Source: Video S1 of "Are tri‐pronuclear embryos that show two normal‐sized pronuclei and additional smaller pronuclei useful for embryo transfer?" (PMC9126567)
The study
A retrospective study of human eggs fertilised by intracytoplasmic sperm injection (ICSI) in a clinic. The authors follow "2.1PN" zygotes, defined at the fertilisation check 16–18 h after ICSI as having two polar bodies, two normal-sized pronuclei and one additional pronucleus no larger than one-third of normal size. They compare their development with that of ordinary two-pronucleus zygotes and test blastocyst chromosomes.

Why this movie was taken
To look at how the pronuclei of a 2.1PN zygote arise and behave. The file caption gives no details; the text cites the movie for the additional smaller pronucleus. It appears to be one unstained, living human zygote in transmitted light, a single greyscale view with no fluorescent marker. Embryos were cultured singly in a well-of-the-well dish in single-step medium under oil. No clock or scale bar is visible in the frames supplied; frame interval, start time after ICSI and scale are not stated.

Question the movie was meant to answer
When and where does each pronucleus become visible in the zygote, and does it move afterwards?

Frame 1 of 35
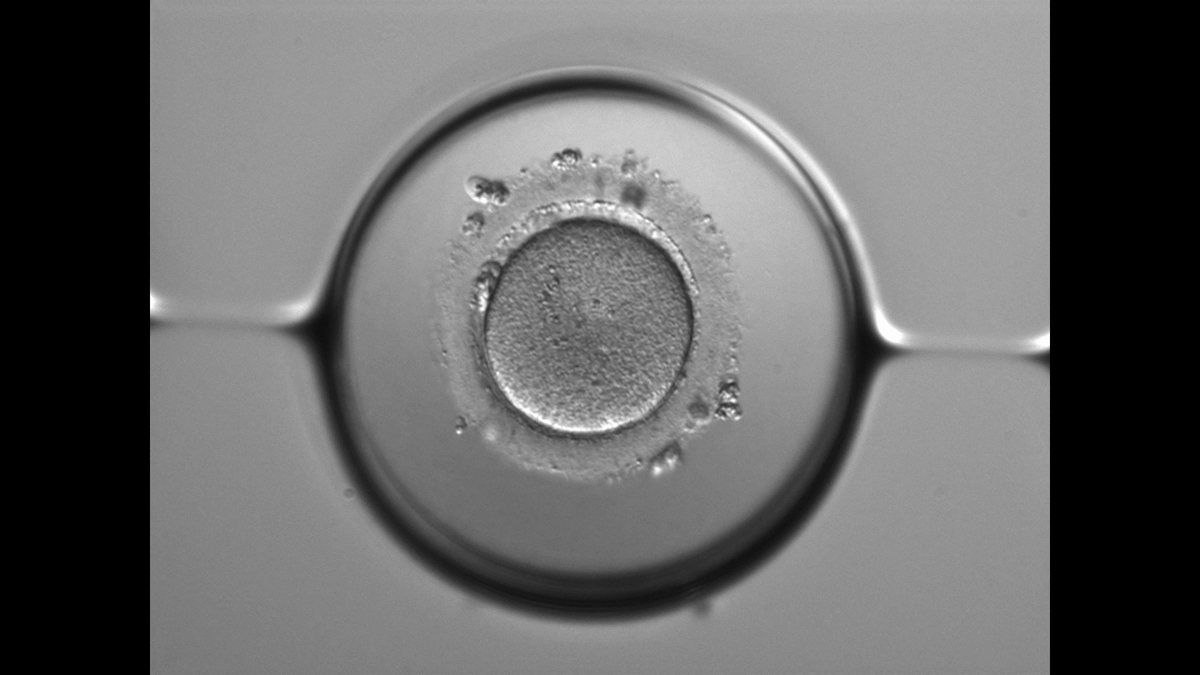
This is a single human egg after ICSI, at the point where two separate genomes are to be packaged into nuclei. The cell lies inside its zona pellucida, the glycoprotein coat, with remnants of cumulus/corona cells still clinging to the outside. In the perivitelline space, lobed material pressed against one side of the egg is probably polar body, though I cannot count one or two bodies here.

Normally, sperm PLC-zeta sets off calcium oscillations, and the egg completes meiosis II and expels a second polar body. The remaining maternal chromosomes and the decondensing sperm chromatin then each acquire a nuclear envelope. Microtubules from the sperm aster, with dynein, draw the two pronuclei together. A chromosome or fragment left apart from its set can build its own envelope, a likely source of a small extra pronucleus. Where and when each one appears, and whether it moves, therefore bears on its origin.

At present the egg has no convincing pronucleus. Unstained pronuclei show as smooth discs that exclude organelles and contain nucleolar precursor bodies, whereas this cytoplasm is granular almost throughout. A few coarser inclusions lie on the polar-body side, and their identity is unclear. The egg is probably before pronuclear formation, although a pronucleus outside the focal plane could be missed.

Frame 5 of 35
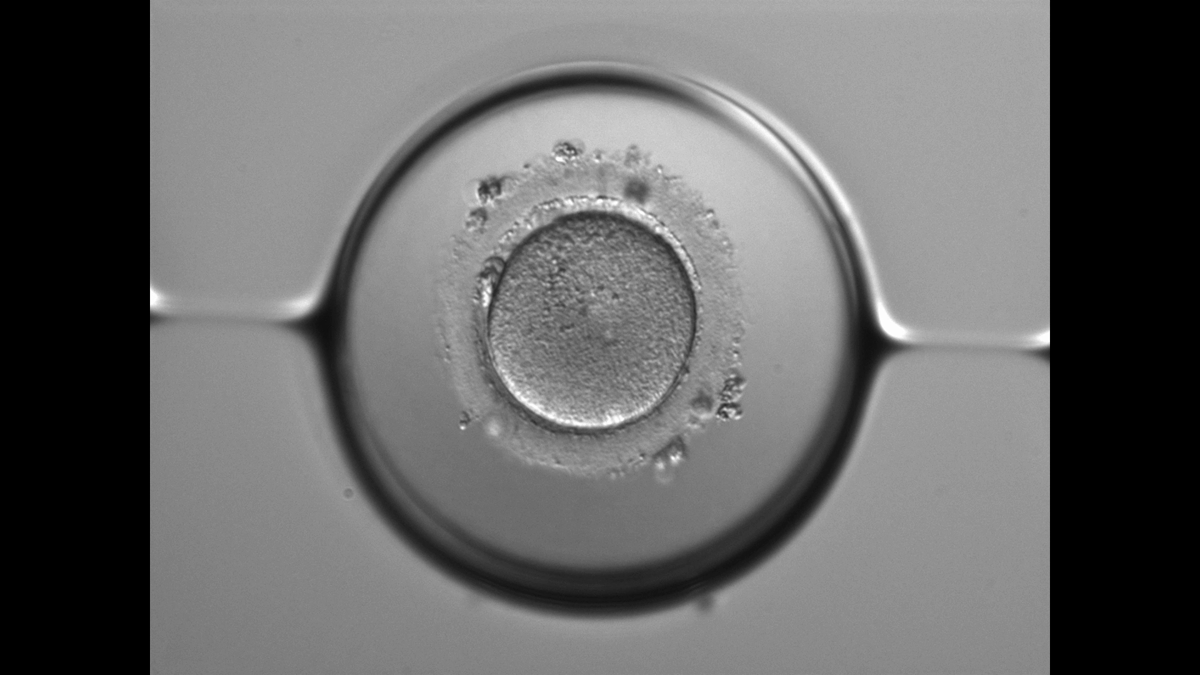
The egg still has no recognisable pronucleus, so both genomes are probably still being remodelled, as chromatin without a nuclear envelope large enough to be seen in unstained cytoplasm. Organelles continue to fill the cell as an almost unbroken granular field, with no smooth disc and no nucleolar precursor bodies at the cortex, beside the polar-body material or in the centre. The coarse inclusions near the polar-body material look less sharply clustered, which could reflect slow cytoplasmic stirring or a slight change of focus.

A faint, slightly paler patch with a few small granules persists near the centre. A sperm aster clearing organelles around itself could look like this, but the patch has no boundary and was already hinted at earlier, so I would not call it a forming pronucleus. The lobed material in the perivitelline space stays in place, and no new polar body is seen being extruded.

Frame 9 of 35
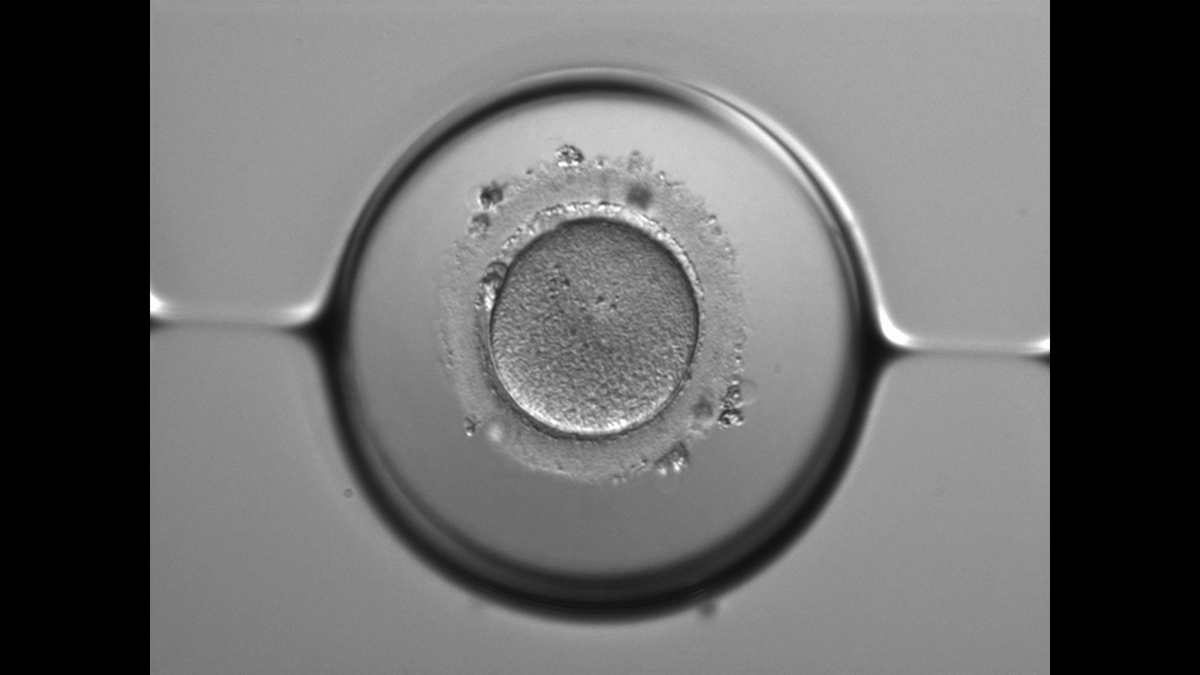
The egg remains in the interval before pronuclei can be seen: no smooth, organelle-free disc and no nucleolar precursor bodies have appeared at the cortex, near the polar-body material or in the centre. Maternal and sperm chromatin are probably still decondensing and gathering envelope membrane, which unstained cytoplasm hides until nuclei swell enough to displace organelles.

The cytoplasm is jostled rather than rearranged. The coarse inclusions on the polar-body side stay in the same loose group, at about the same distance from the cortex, while the surrounding granular field changes in texture as slow stirring or a small focus change would make it. The few central granules persist, and the paler patch beside them has neither grown nor gained an edge, which weakens the idea of an expanding sperm aster there. The polar-body material stays in place, with no new extrusion visible.

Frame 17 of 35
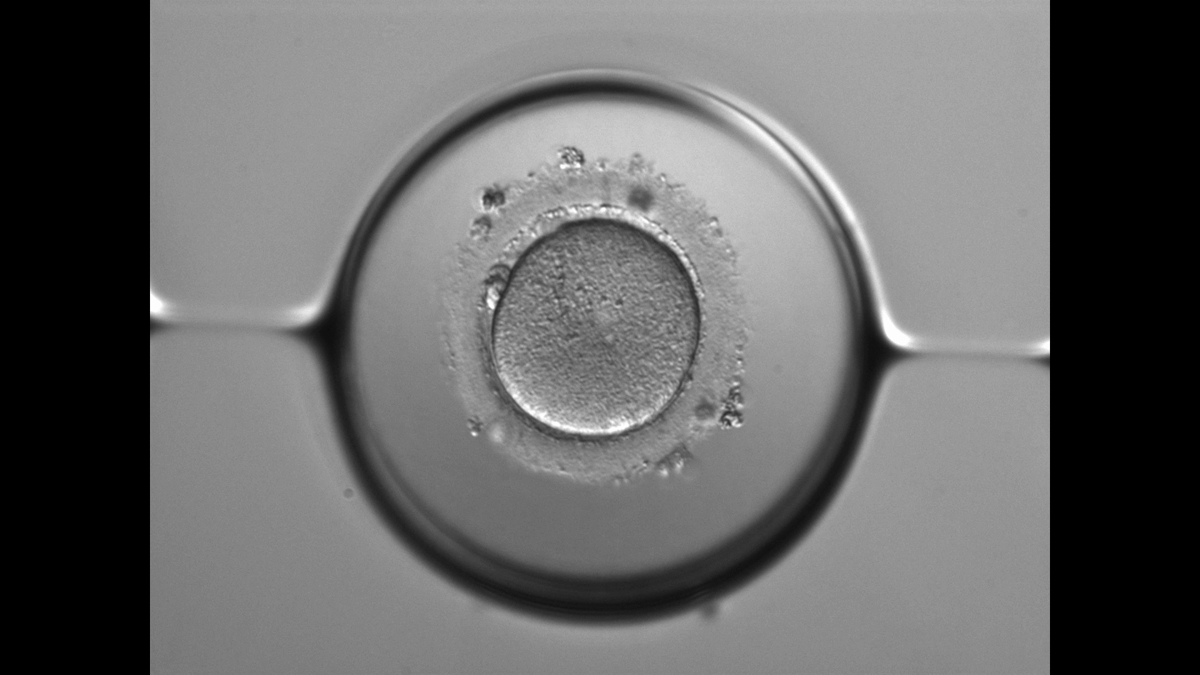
The egg is still without a definite pronucleus and shows no lasting internal reorganisation over this interval, so both genomes probably remain too little enclosed or too small to displace organelles visibly. The coarse inclusions on the polar-body side keep their loose grouping and their distance from the cortex, and the few central granules stay beside the small paler patch.

That patch is no paler than before and has not moved. Something therefore keeps this spot poor in organelles, or it is a stable feature of the cytoplasm. A sperm aster holding organelles back is one possible cause and a very early pronucleus is another, but without a rim, clear nucleolar precursor bodies or growth I would not count it, nor assign it to egg or sperm. The polar-body material remains beside the egg, with no new extrusion visible.

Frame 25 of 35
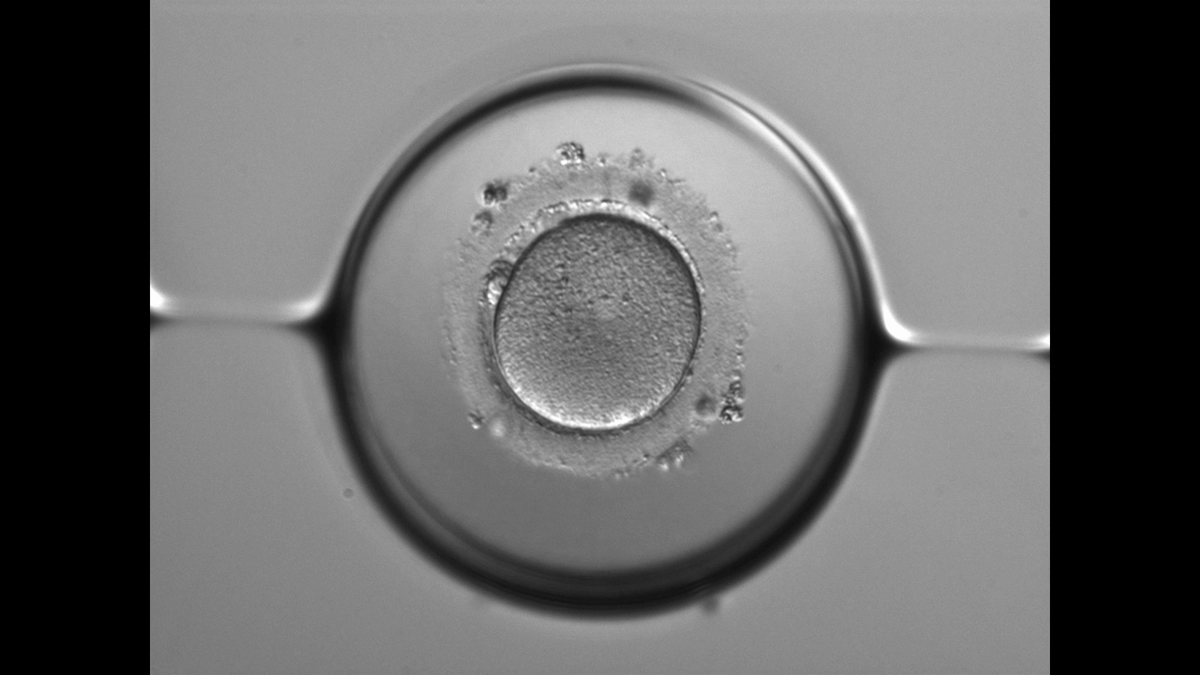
The egg keeps a small clearing near its centre but still shows no definite pronucleus, so nuclear assembly, if it is under way there, has not yet produced an envelope large enough to see. The smooth, pale patch has held its place through this interval. A few granules gathered at its edge partway through, then became less distinct, and no rim or nucleolar precursor bodies followed. Its persistence makes random organelle jostling less likely. A sperm aster holding organelles back or a very small early pronucleus both remain possible.

The coarse inclusions on the polar-body side stay as a loose group at much the same depth, with only small changes in their arrangement, so no directed transport is visible yet. The polar-body material stays in place, and no pronuclear movement can be judged.

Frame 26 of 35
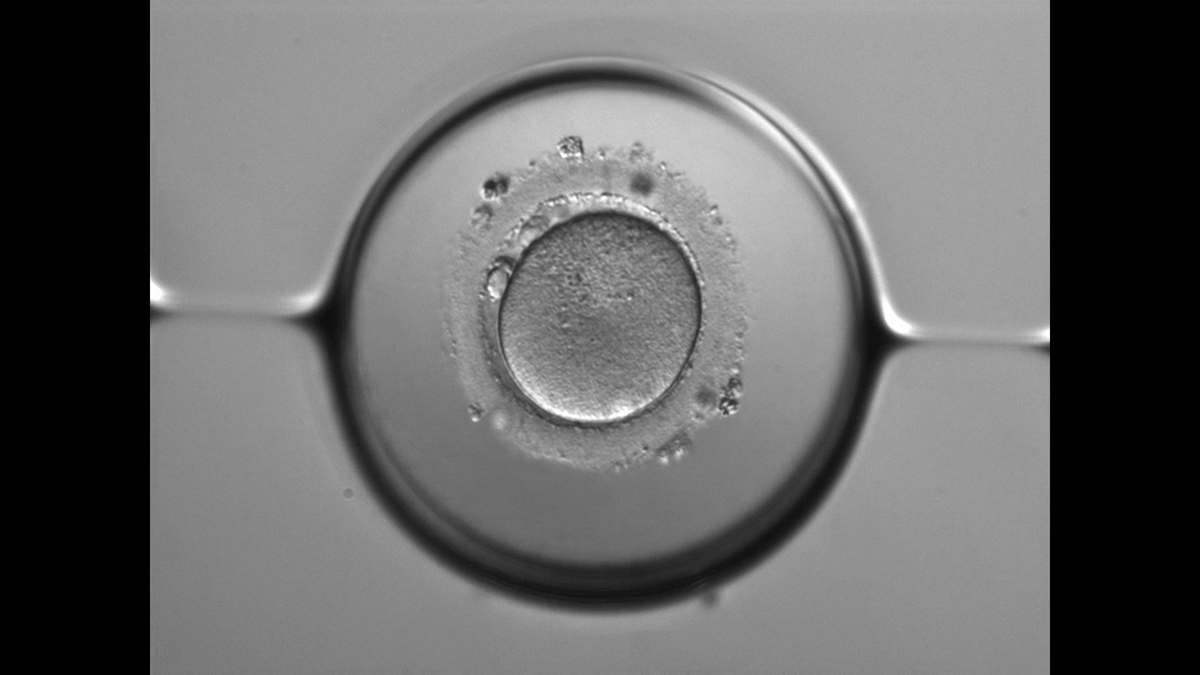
The egg contracts away from its zona and a pale, lobed body appears in the widened perivitelline space beside the original polar-body material, so it is probably extruding or has just extruded the second polar body. The egg loses about 4% of its outlined area in this one step, after staying within about 1% before. This fits loss of cytoplasm and cortical contraction at the end of meiosis II, after which the maternal chromosomes are free to form a pronucleus. In other ICSI eggs, extrusion comes hours before pronuclei appear, which would fit their absence here. No bud or furrow was caught, so an existing body rolling into view is not excluded. However, the zona stays equally sharp and the central granules keep nearly the same places, which makes a focus shift or rolling less likely.

Inside, the granular field becomes finer, and the coarse inclusions stand out more and lie slightly further from the cortex. The pale central patch remains in place, less smooth and less sharply limited than before. No rimmed disc or nucleolar precursor bodies are visible, so no pronucleus can be counted yet.

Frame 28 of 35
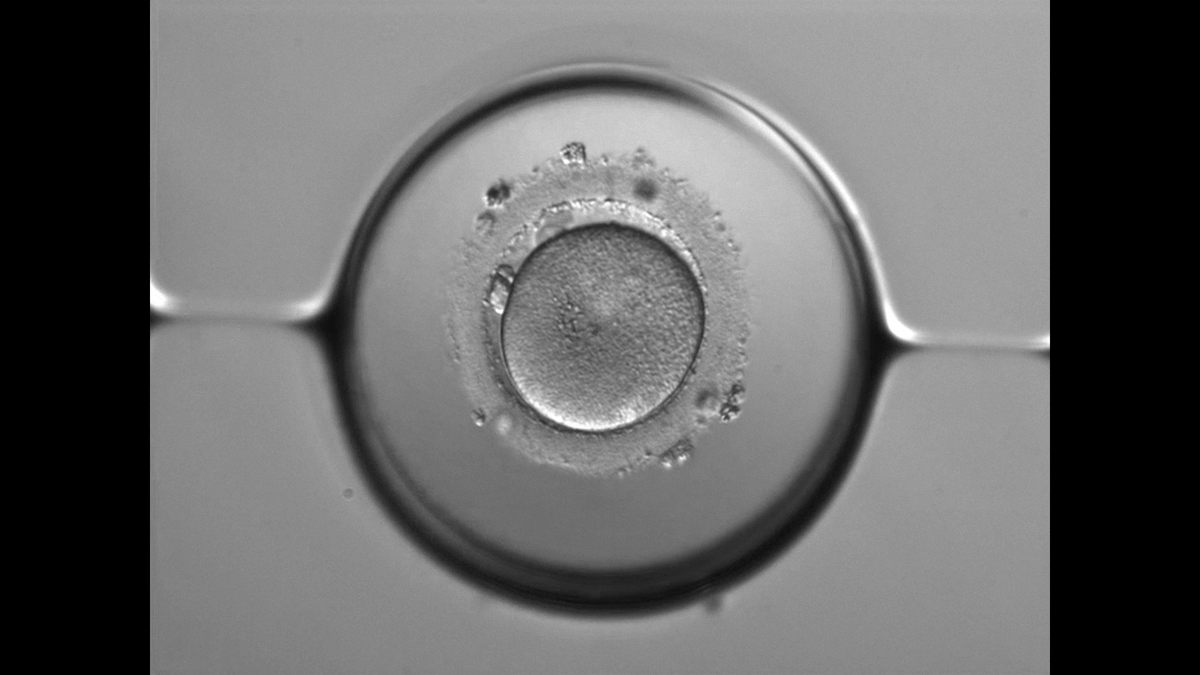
The egg is now clearly moving its organelles near the centre, although there is still no countable pronucleus. The coarse inclusions gather in steps into a compact group that lies deeper in the cell than before, and the pale central region beside them widens and becomes paler. Microtubules of a sperm aster could sort organelles this way, and newly enclosed pronuclei could push them aside. However, the pale region has no continuous rim or clear nucleolar precursor bodies, and slow cytoplasmic flow could give the same picture. This is the first time the long-standing central patch has grown, which makes a link with nuclear assembly more likely.

The pale body in the perivitelline space persists beside the original polar-body material, but looks smoother and flatter against the egg, and the egg stays contracted. Both favour a real second polar body over a passing optical effect. Its extrusion was not captured, so the timing of meiotic exit remains uncertain.

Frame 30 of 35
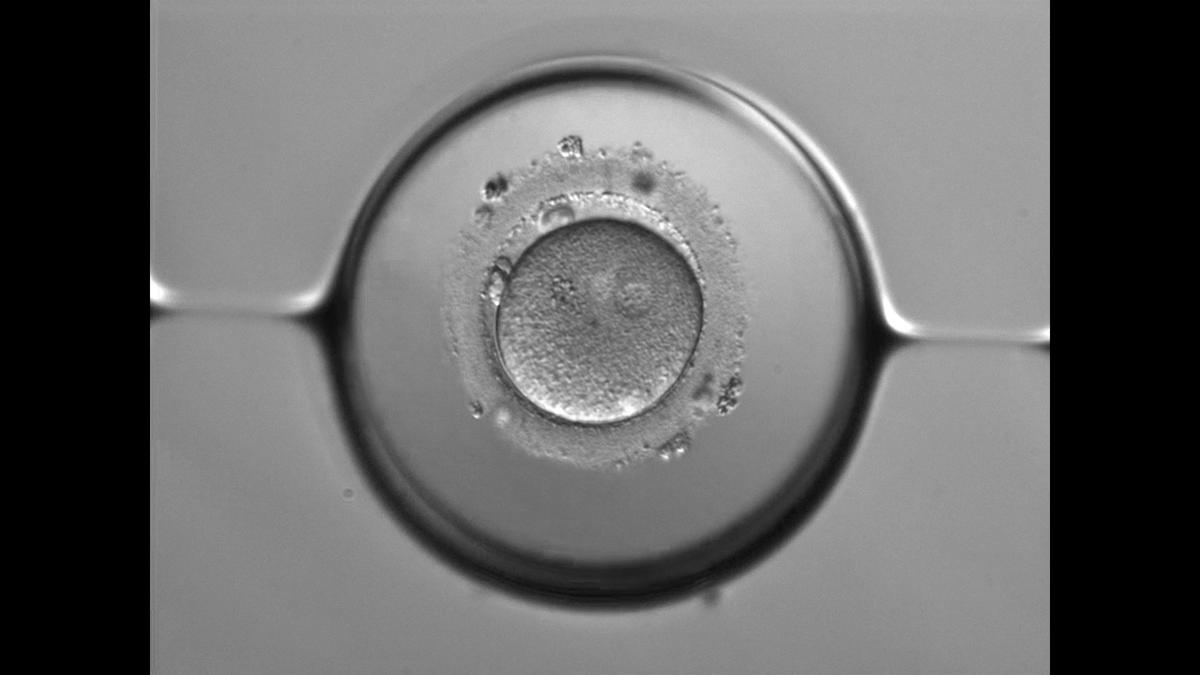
The egg has now assembled a nucleus large enough to see. A round, rimmed disc holding several small granules, probably nucleolar precursor bodies, has appeared just off centre, beyond the pale patch as seen from the coarse inclusions. It emerged as a small outline and then widened in nearly the same place, as expected when a new envelope imports protein through its pores, swells and pushes organelles aside. I would count it as the first pronucleus.

The pale patch beside it briefly looked ring-like, then lost that edge while staying just as pale. It is probably a second nucleus starting to form, although organelle-poor cytoplasm is still possible, so I would not count it yet. The earlier clearing thus lay next to the first nucleus rather than clearly becoming it.

The pale perivitelline body now has a rounded outline, strengthening the case for a second polar body. In other human zygotes the male pronucleus usually appears first and the female one nearer the second polar body [PMC11989818]. Being first and well away from that body hints at sperm origin here, but cannot settle it. No migration is evident yet.

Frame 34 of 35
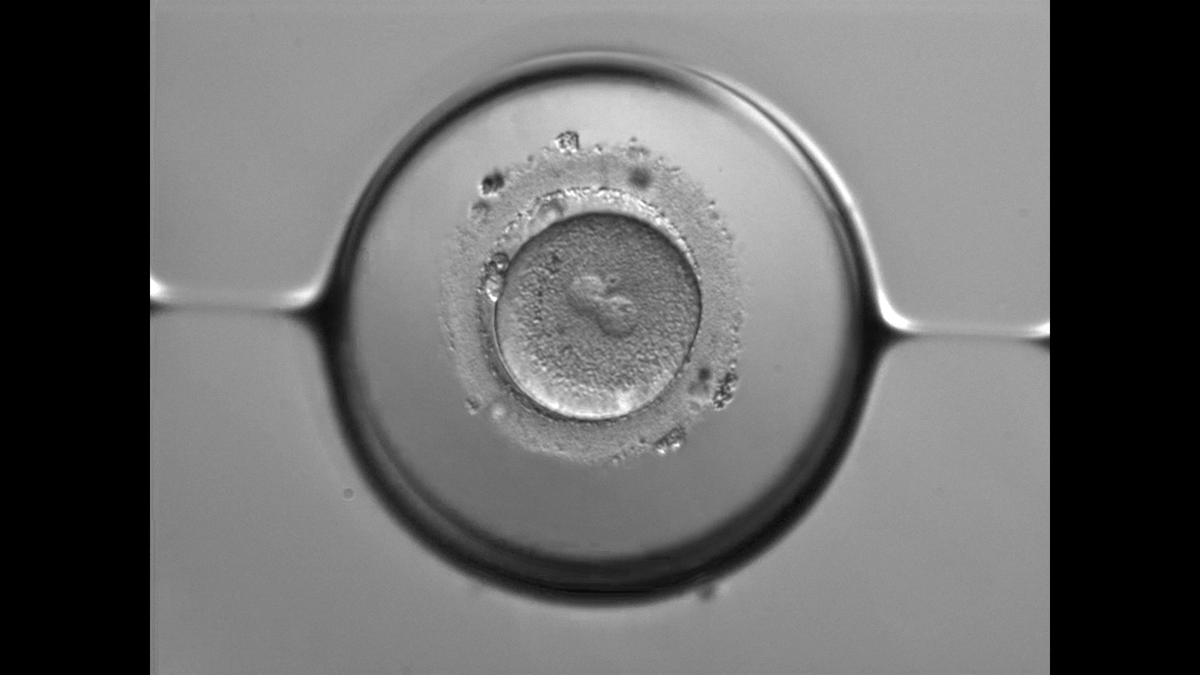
The zygote has now assembled a second large nucleus beside the first, brought the two toward its centre, and begun to show a third, tiny one. The pale patch swelled into a smooth, bounded lobe that touched the first pronucleus as soon as it gained an edge, so it was probably this pronucleus forming. The first pronucleus moves inward in several shrinking steps, its distance from the egg centre falling from about 0.44 to 0.21 of the egg radius, while both enlarge. Dynein on sperm-aster microtubules probably drives this, as in other zygotes, though nothing here reports either.

In the notch between the pair, a small body first hinted at early in the approach becomes a ring around one dark granule, probably a small pronucleus with a single nucleolar precursor body. It lies against the second pronucleus.

Meanwhile the granules withdraw from the cortex on the side facing away from where the first pronucleus arose, leaving a clear rim. Such a cytoplasmic halo is common in human zygotes and is regarded as a sign of microtubule-organised transport [PMC8620661]. The coarse inclusions spread into an arc at the inner edge of this rim. Parental origin remains unresolved; the second pronucleus lies nearer the polar bodies, which hints that it is maternal.

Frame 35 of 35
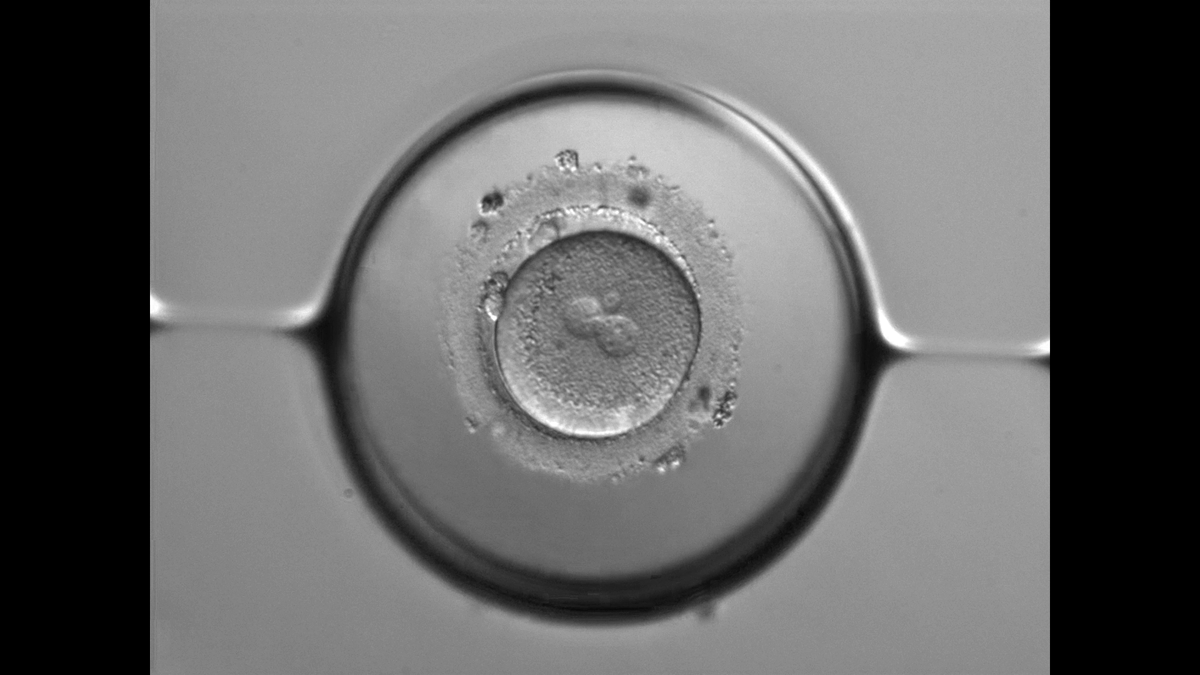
The zygote's third nucleus is now distinct, completing the 2.1PN pattern. The small ring in the notch between the two large pronuclei has become a rounded body with a clearer rim, about a third to two-fifths of their diameter, so clustered organelles are now an unlikely explanation. It stays close to where it was already outlined, and no travel from elsewhere was seen. Having so little chromatin, it could take longer to clear enough cytoplasm to be seen, or it may have come into focus late.

Probably one or a few chromosomes, or a fragment, stayed apart from their set and built a separate envelope. In another series, most small pronuclei (80%) were assigned to the maternal side because they arose beside the pronucleus nearer the second polar body [PMC11224203]. This one first lay against the second pronucleus, the one nearer the polar bodies, so maternal chromosomes mis-segregated at meiosis II are a plausible source, not a proven one.

The large pair stays in contact with clearer rims, and the first pronucleus shows several probable nucleolar precursor bodies. The first has stopped moving and the second may still edge slightly inward. The clear cortical rim persists, with the coarse inclusions along its inner edge.

